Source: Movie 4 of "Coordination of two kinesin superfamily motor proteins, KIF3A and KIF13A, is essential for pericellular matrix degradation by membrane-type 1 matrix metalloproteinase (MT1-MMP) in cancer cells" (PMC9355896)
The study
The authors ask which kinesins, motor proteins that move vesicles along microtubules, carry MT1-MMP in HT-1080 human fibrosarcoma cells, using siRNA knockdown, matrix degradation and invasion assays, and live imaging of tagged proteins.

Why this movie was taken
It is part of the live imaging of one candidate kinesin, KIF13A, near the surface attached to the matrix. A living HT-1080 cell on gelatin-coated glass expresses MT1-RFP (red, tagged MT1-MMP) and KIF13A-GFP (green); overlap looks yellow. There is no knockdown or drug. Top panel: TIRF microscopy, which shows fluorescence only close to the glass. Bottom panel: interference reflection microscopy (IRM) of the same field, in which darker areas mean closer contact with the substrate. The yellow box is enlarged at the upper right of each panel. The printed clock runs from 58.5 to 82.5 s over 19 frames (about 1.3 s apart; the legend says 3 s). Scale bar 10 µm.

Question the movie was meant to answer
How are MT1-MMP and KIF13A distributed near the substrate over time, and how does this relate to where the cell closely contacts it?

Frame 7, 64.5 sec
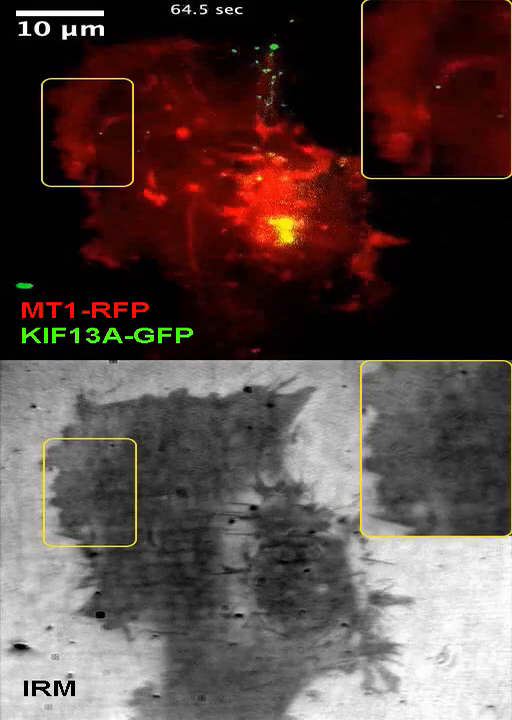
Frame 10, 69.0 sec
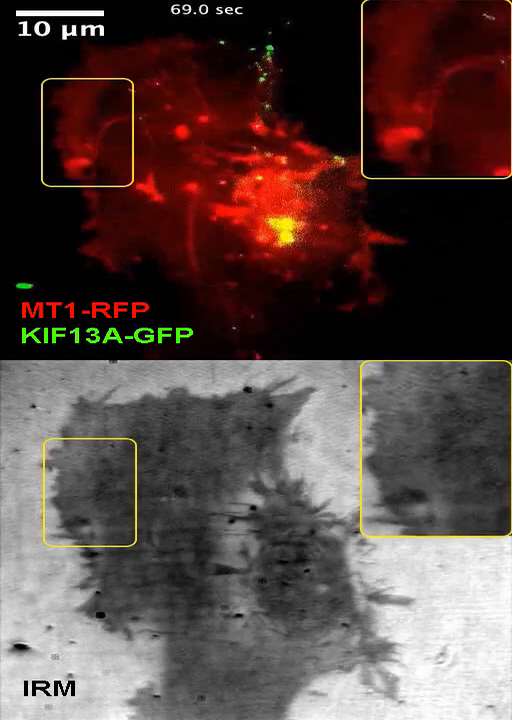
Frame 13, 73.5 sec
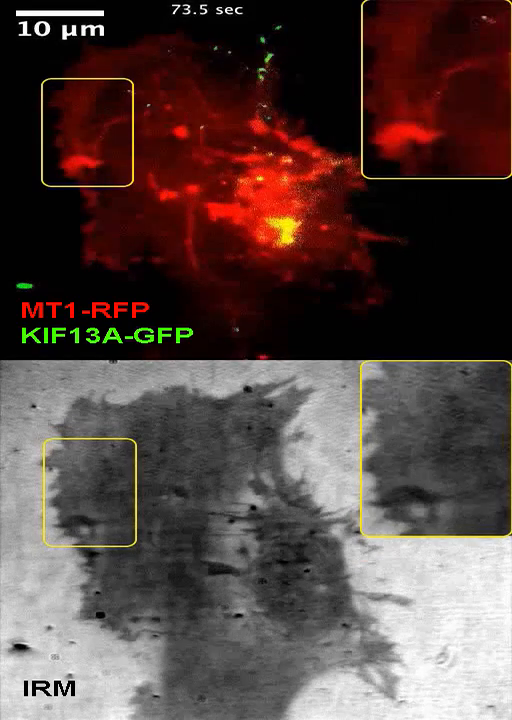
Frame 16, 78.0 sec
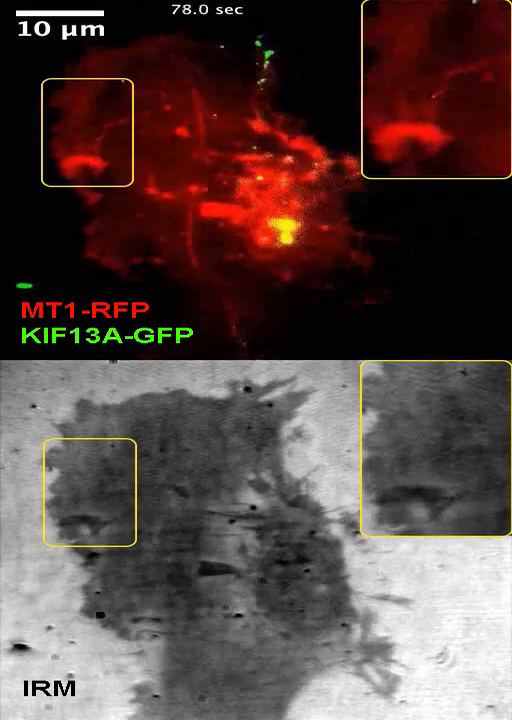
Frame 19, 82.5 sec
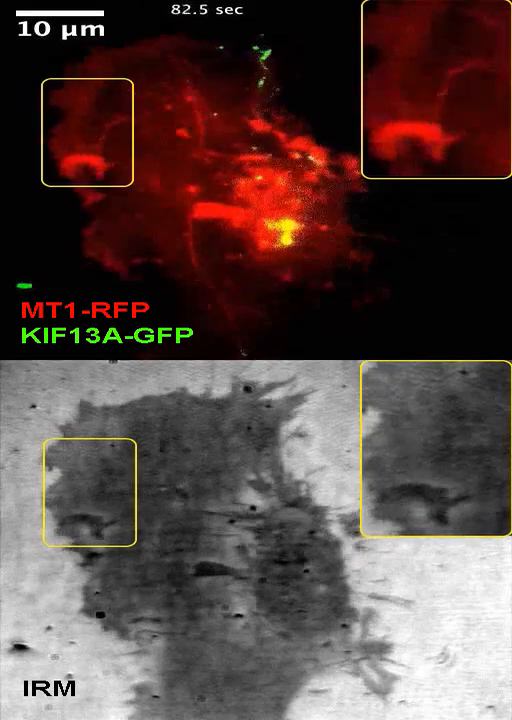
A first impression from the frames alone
A close-contact arch carrying MT1-MMP assembles around a zone of lifted membrane in about 15 s. In the frames, a small MT1-MMP patch widens into an arch with a downward limb while IRM shows a matching dark arc. The area enclosed by the arch is pale in IRM and low in MT1-MMP, and it turns paler after 70.5 s. No clear KIF13A is seen inside. Adhesion tightening on one side as membrane lifts on the other suggests a fold, a fluid pocket or a curved matrix-engaging structure rather than a simple spot contact. In other work, MT1-MMP and TKS5 can form curved contacts along matrix fibres, but this substrate is gelatin and no TKS5, actin or degradation is shown, so a degradative arc is a guess. Membrane settling into the TIRF layer explains much of the brightening, and whether protease is also enriched is open.

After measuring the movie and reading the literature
Protease-rich contact spreads around an older membrane gap
At the edge of one cancer cell, a patch carrying a matrix-cutting enzyme comes into close contact with the surface and spreads into an arch in about 17 seconds around a gap that was already there, an event the authors already show as enzyme build-up at a growing contact.

In the boxed margin of one HT-1080 cell, a small MT1-MMP patch appears at about 63 s, spreads into an arch about 5.4 um wide by 79.5 s and stops. Its area above a fixed threshold grows from 78 to 1696 inset pixels, and other thresholds give the same course. The same pixels darken in IRM, from 85 to 55, within about one frame of the red rise. The field does not drift, and the event appears in both the main panel and the enlargement. The close-contact arch is real, but it is one event.

The second half of the reader's account needs correcting. The pale spot is not membrane lifted as the arch tightens. It is palest and emptiest of MT1-MMP in frame 1 (IRM 135, red 11). It darkens and gains red until 70.5 s (IRM 96, red 55), then rebounds only to about 109. The un-enlarged panel agrees. The arch grows around an older gap that partly closes, with a small late lift there and on the right flank.

Is protease enriched, or just nearer? The decisive test, a membrane dye, does not exist here. This arch is redder (147) than the 90th percentile (106) of old contact of equal IRM grey outside the perinuclear zone, but a doubled membrane would do the same. Counts speak against a wider rule: only 2 of 7 new non-perinuclear sites in this cell, the arch included, and 3 of 24 in Movie 3 stand out. A wedge near the nucleus that darkens and brightens is no redder than its surroundings would predict. The other two movies opened are confocal and cannot test this.

KIF13A is not seen in the arch. One punctum on the nearby tubule comes within about 1.5 um as growth starts; causation is untested.

I favour a ventral fold or small lamellipodial sheet zipping down around a gap; this is inference. A degradative arc is unlikely: curved invadopodia follow collagen fibres and last tens of minutes, and ventral rosettes on gelatin take minutes.

The source paper already shows this event: Fig. 5f presents the same box with arrows on the patch and its IRM match, and the text says MT1-RFP accumulates at the growing adherent membrane. Fig. 8 shows curved marginal MT1-MMP bands with actin and beta1 integrin in fixed cells. The arch shape, gap and speed go undescribed, but add little.

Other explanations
1. Pure TIRF height effect. For: red and IRM synchronous; most new contacts elsewhere are no redder than old contact. Against: arch above the 90th percentile of equal-grey contact outside the perinuclear zone. About 13%.
2. Delivery-driven enrichment down the red tubule with KIF13A (authors' suggestion). For: the tubule points at the arch and a punctum nears it at 66 s. Against: one punctum, no green in the arch, tubule red nearly flat (90 to 101), patch visible at 63 s. About 12%.
3. Degradative invadopodial arc or rosette. For: curved, carries MT1-MMP. Against: forms in 17 s with no fibres or invadopodial marker; rosettes on gelatin take minutes and were reported unable to degrade efficiently. About 7%.
4. Active lifting or fluid pocket coupled to arch growth. For: small late rebound and right-flank paling. Against: the gap precedes the arch and closes on net. About 4%.
5. Drift, refocus or compression. Against: checks. About 1%.

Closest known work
Nearest: PMC9355896 itself (passages, Figs 2, 5, 8 opened): the same event. Left over: arch shape, pre-existing gap with partial closure, and timing.
PMC4370635 (passages opened): ventral cortactin rosettes in MDA-MB-231 cells on gelatin, by TIRF, expanding as waves and merging with the cell edge. Same: curved, ventral, expanding. Differs: actin markers, minutes, no MT1-MMP/IRM pair seen in passages read.
PMC6814785 (passages opened): curved TKS5/MT1-MMP invadopodia on collagen fibres, lifetime about 41 min. Differs: fibres, far slower; it describes 0.5-1 um puncta on gelatin.
PMC11816416 (review passages opened): MT1-MMP at lamellipodia, ruffles and focal adhesions, where membrane is closest to matrix.
Searches found nothing closer.

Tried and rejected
Lifting concurrent with arch growth: rejected, gap palest at the start. IRM leading red or the reverse: unresolved at 1.5 s. KIF13A in the arch: not seen, while the same measure detects puncta on the tubule. New contact as a rule MT1-rich: came out against. Wedge as a second enriched contact: dropped, it matches perinuclear contact of equal grey. Drift and focus: rejected. Searches on gap closure and IRM height: no match.

